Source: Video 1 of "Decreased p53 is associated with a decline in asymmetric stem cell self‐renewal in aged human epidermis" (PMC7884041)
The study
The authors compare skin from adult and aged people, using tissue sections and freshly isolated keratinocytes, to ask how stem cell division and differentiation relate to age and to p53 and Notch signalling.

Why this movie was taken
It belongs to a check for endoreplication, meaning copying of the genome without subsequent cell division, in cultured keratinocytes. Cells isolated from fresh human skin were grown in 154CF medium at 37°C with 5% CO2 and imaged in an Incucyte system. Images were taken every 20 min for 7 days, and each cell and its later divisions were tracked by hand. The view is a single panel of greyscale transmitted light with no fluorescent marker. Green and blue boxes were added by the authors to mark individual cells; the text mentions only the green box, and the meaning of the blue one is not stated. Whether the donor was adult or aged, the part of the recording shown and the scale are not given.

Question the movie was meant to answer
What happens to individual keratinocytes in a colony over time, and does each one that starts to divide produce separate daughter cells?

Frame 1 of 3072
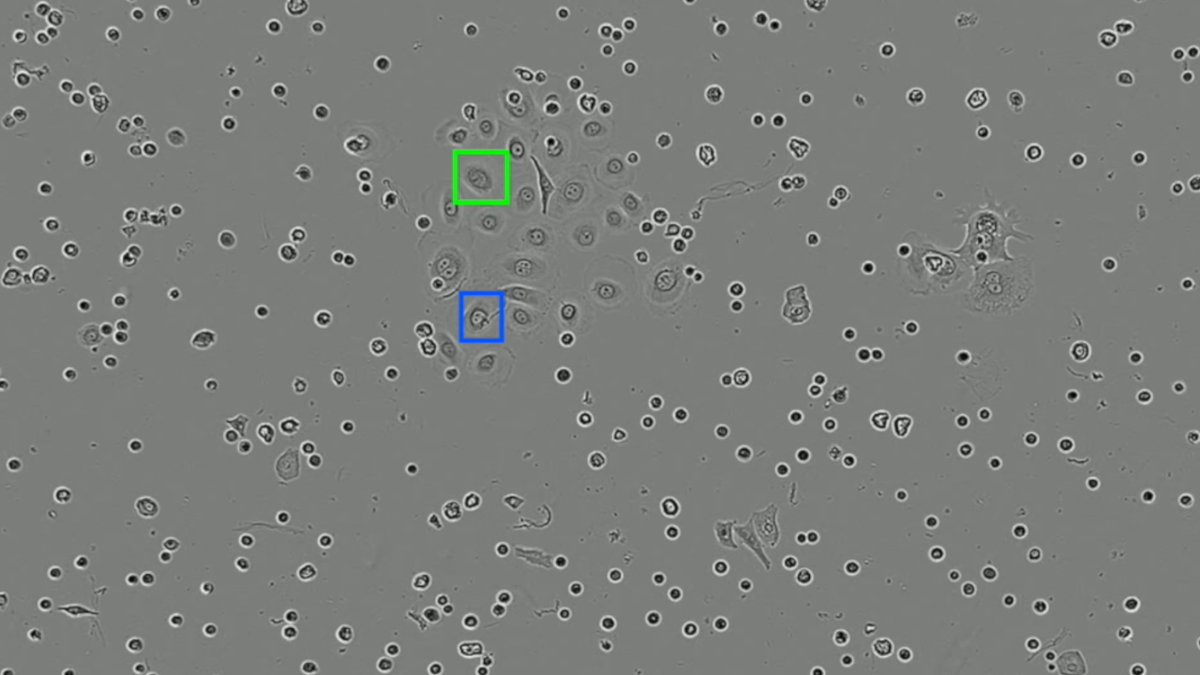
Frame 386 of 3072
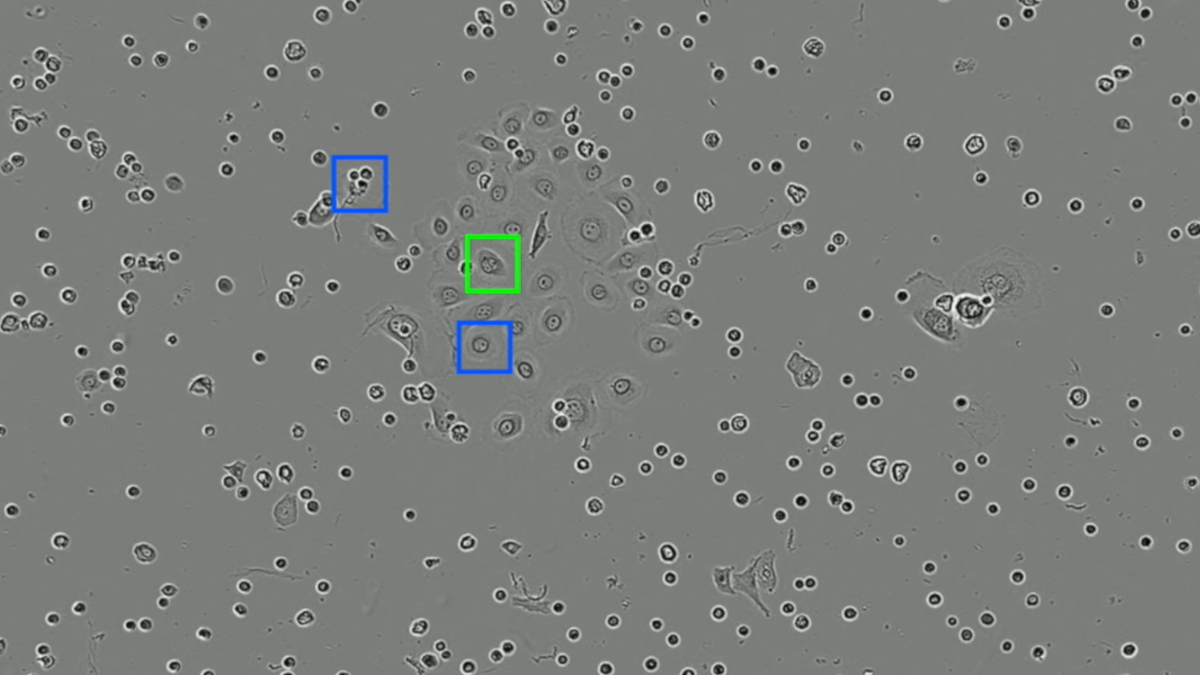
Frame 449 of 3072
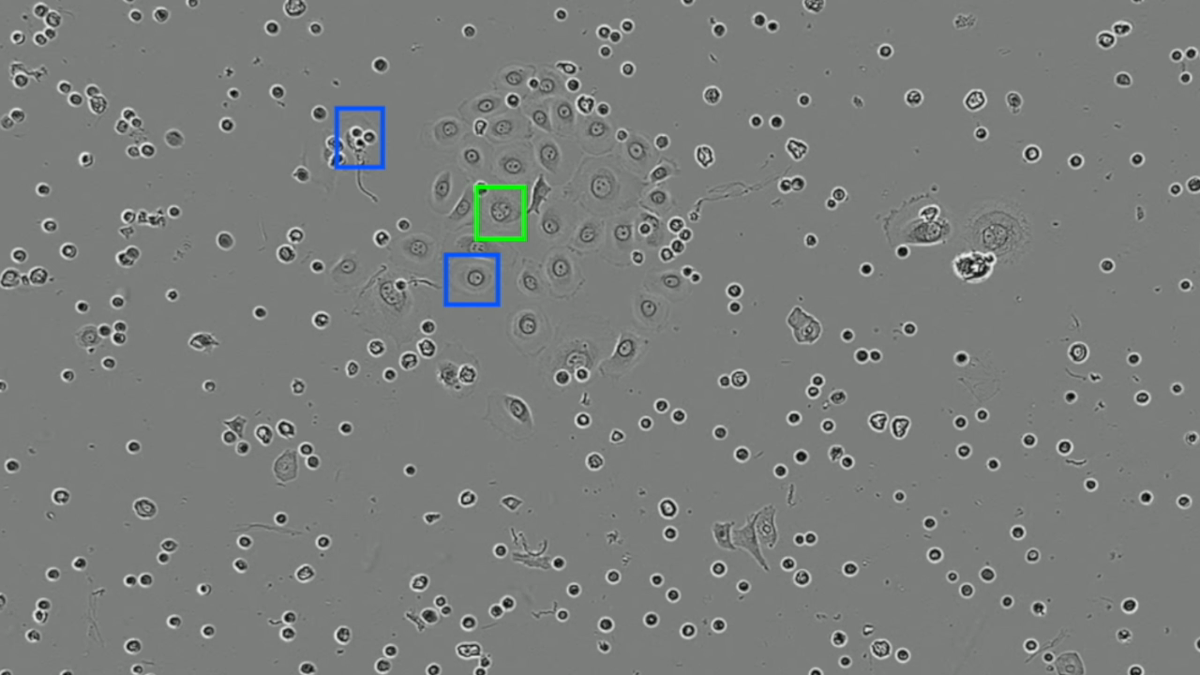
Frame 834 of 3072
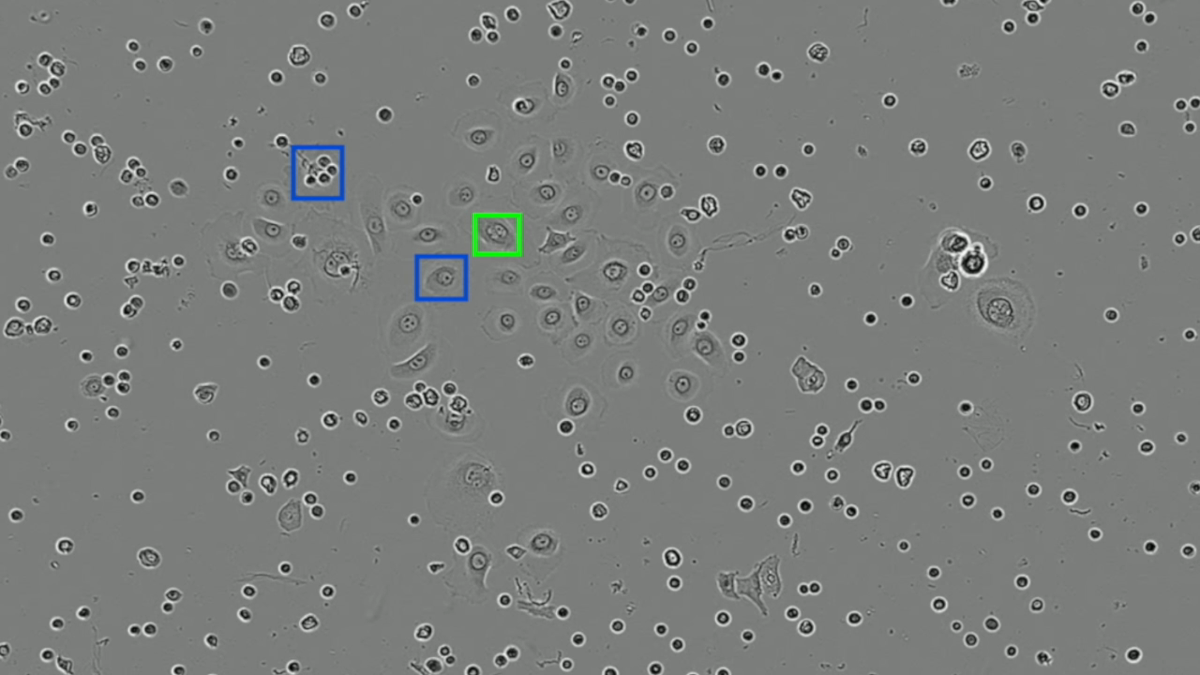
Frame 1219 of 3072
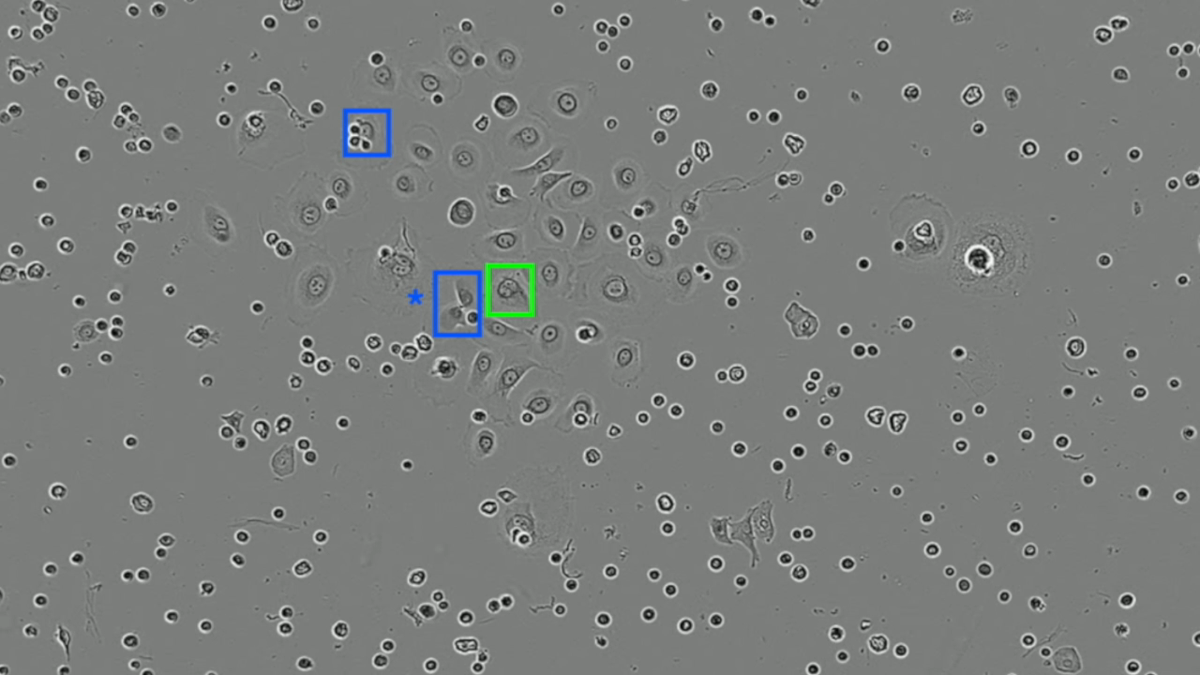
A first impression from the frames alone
Cytokinesis reverses late, after the two daughters have already respread, leaving one cell with two abutting nuclei. Seen: the cell rounds and furrows. At frame 88 it is two elongated, flattened bodies lying apart. By frames 175-263 there is one spread cell with a two-lobed nuclear region. The notes place the reversal about five images after the furrow. Known: most cytokinesis failures come from a furrow that never forms or regresses early, or from a bridge that regresses before abscission. Inference: the furrow worked and the failure lay at the bridge or abscission stage, possibly through trapped chromatin, weak midbody anchoring or too little outward pulling. Genome doubling in this culture can therefore follow an attempted mitosis rather than a skipped one. Re-fusion after true separation is less likely but not excluded.

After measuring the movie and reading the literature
A skin cell's division reverses very late
In one of nine skin-cell divisions that could be followed in a culture movie, the two halves pinched in, flattened and moved apart, then came back together about 80 to 100 minutes later as one cell with two nuclei.

The event is real, but it is one event: 1 of 9 early divisions that could be scored, with a tenth hidden by debris. The tests that would decide its mechanism, namely membrane, midbody and DNA labels, cannot be run on this movie.

What is seen. After removing stage jumps, the green-boxed keratinocyte rounds in image 2, furrows in image 3 and becomes two elongated, flattened bodies in images 5-6. By image 8 two nuclei lie close together, and they soon abut inside one spread outline. That is about 80-100 min after the furrow at the stated 20 min per image. The bodies were never visibly apart, contrary to the first reader: their tips touch, with no gap. Centre distance rose from 13.8 to 34.4 pixels and fell to about 10.

What speaks against a simple reading. Two control pairs also drew nearer after furrowing. Pair G closed to 11.8 pixels, then parted; pair F fell from 36 to 24. Coming closer is therefore not proof. The green cell differs because its nuclei share one outline and never part in any of 203 later images. Two nuclei are clear for about 22 h; after that a single lobed nuclear region is seen, and the two are often not resolved. No later division into two cells is seen, although debris covers several stretches. The blue cell's daughter divided again after about 25 h.

Interpretation. Late regression before abscission is the best inference, about 0.85. Re-fusion of closed sisters, or very tight contact, is not excluded. Chromatin bridges, weak midbody anchoring and low traction are untested.

The source paper. It already uses this cell as its example of 'non-resolving binucleation', labelled endoreplication, and counts events per colony without an age difference. Figures 2 and 4 do not show this experiment. In the passages read it does not describe the furrow, the delay or the reversal. Here, division was attempted and undone, not skipped; this cannot be extended to the paper's other events.

The literature. The nearest opened paper shows the same route in human hepatocytes, regression 0.5-2.5 h after furrowing. Mammary cells with chromatin bridges regress later. Forced cytokinesis failure makes keratinocytes polyploid and drives differentiation, and binucleate cells occur in human epidermis. What is left is a single timed example in an untreated primary keratinocyte: a modest refinement, and a reason to score the stage of failure in such movies.

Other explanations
1) True abscission, then re-fusion of closed sisters: about 0.06. Not excluded without a membrane label; against it, no gap is visible in img 5-6.
2) Separate sisters that overlap or abut: about 0.06. For it, control G shows transient close contact. Against it, G and F kept two recognisable bodies and G parted within one to two images, whereas the green nuclei share one outline and never part in img 8-210.
3) One body was a neighbour, or tracking error: about 0.02. Against it, registered consecutive images show both bodies arising from one furrowed cell.
4) Splice, drift or focus artefact: about 0.01. Jumps and repeats are regular and register out.
5) Replication with mitosis skipped: excluded for this event by the visible rounding and furrow.

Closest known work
NEAREST OPENED: PMC11090133 (passages), human hepatocyte organoids: normal ingression, then regression 0.5-2.5 h after furrow onset, giving binucleate cells in 5-8% of M phases, linked to loss of midbody anchoring. Same route and timing; different tissue, and it has labels and mechanism. Left as new: one label-free example, with timing, in an untreated primary human keratinocyte.
PMC3343085 (passages): human mammary epithelial cells, chromatin bridges, furrow regression with binucleation 4.6-12 h after anaphase; later, cause shown.
PMC7370216 (passages): forced cytokinesis failure in human keratinocytes gives polyploidy and differentiation; same cell type, drug-induced.
PMC3004957 (passages): binucleate cells in human epidermis, fixed tissue, called endomitosis.
PMC12217976 (passages): unresolved bridges can end in furrow regression and binucleation.
PMC5438690 (passages): failed daughter separation in tumour spheroids.
PMC4505553 (passages): cytokinesis failure and skin ageing, mouse fibroblasts.
Lead from memory, not opened: Shi and King 2005, late furrow regression after nondisjunction, I recall including N/TERT-1 keratinocytes. If right, little novelty remains.

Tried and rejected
Stage jumps and repeated frames as cause: rejected. Neighbour capture: rejected. My first claim that control sisters never re-approach: wrong, G and F do, now withdrawn. My first claim of a double nucleus in every late sample for 65 h: narrowed to clearly two nuclei for about 22 h. A second reversal among the other eight scorable divisions: none; E unscorable. Ploidy of the mother cell: not decidable from img 1-2. A published live sequence of spontaneous late regression in primary keratinocytes: none found in the searches made, which does not show absence.

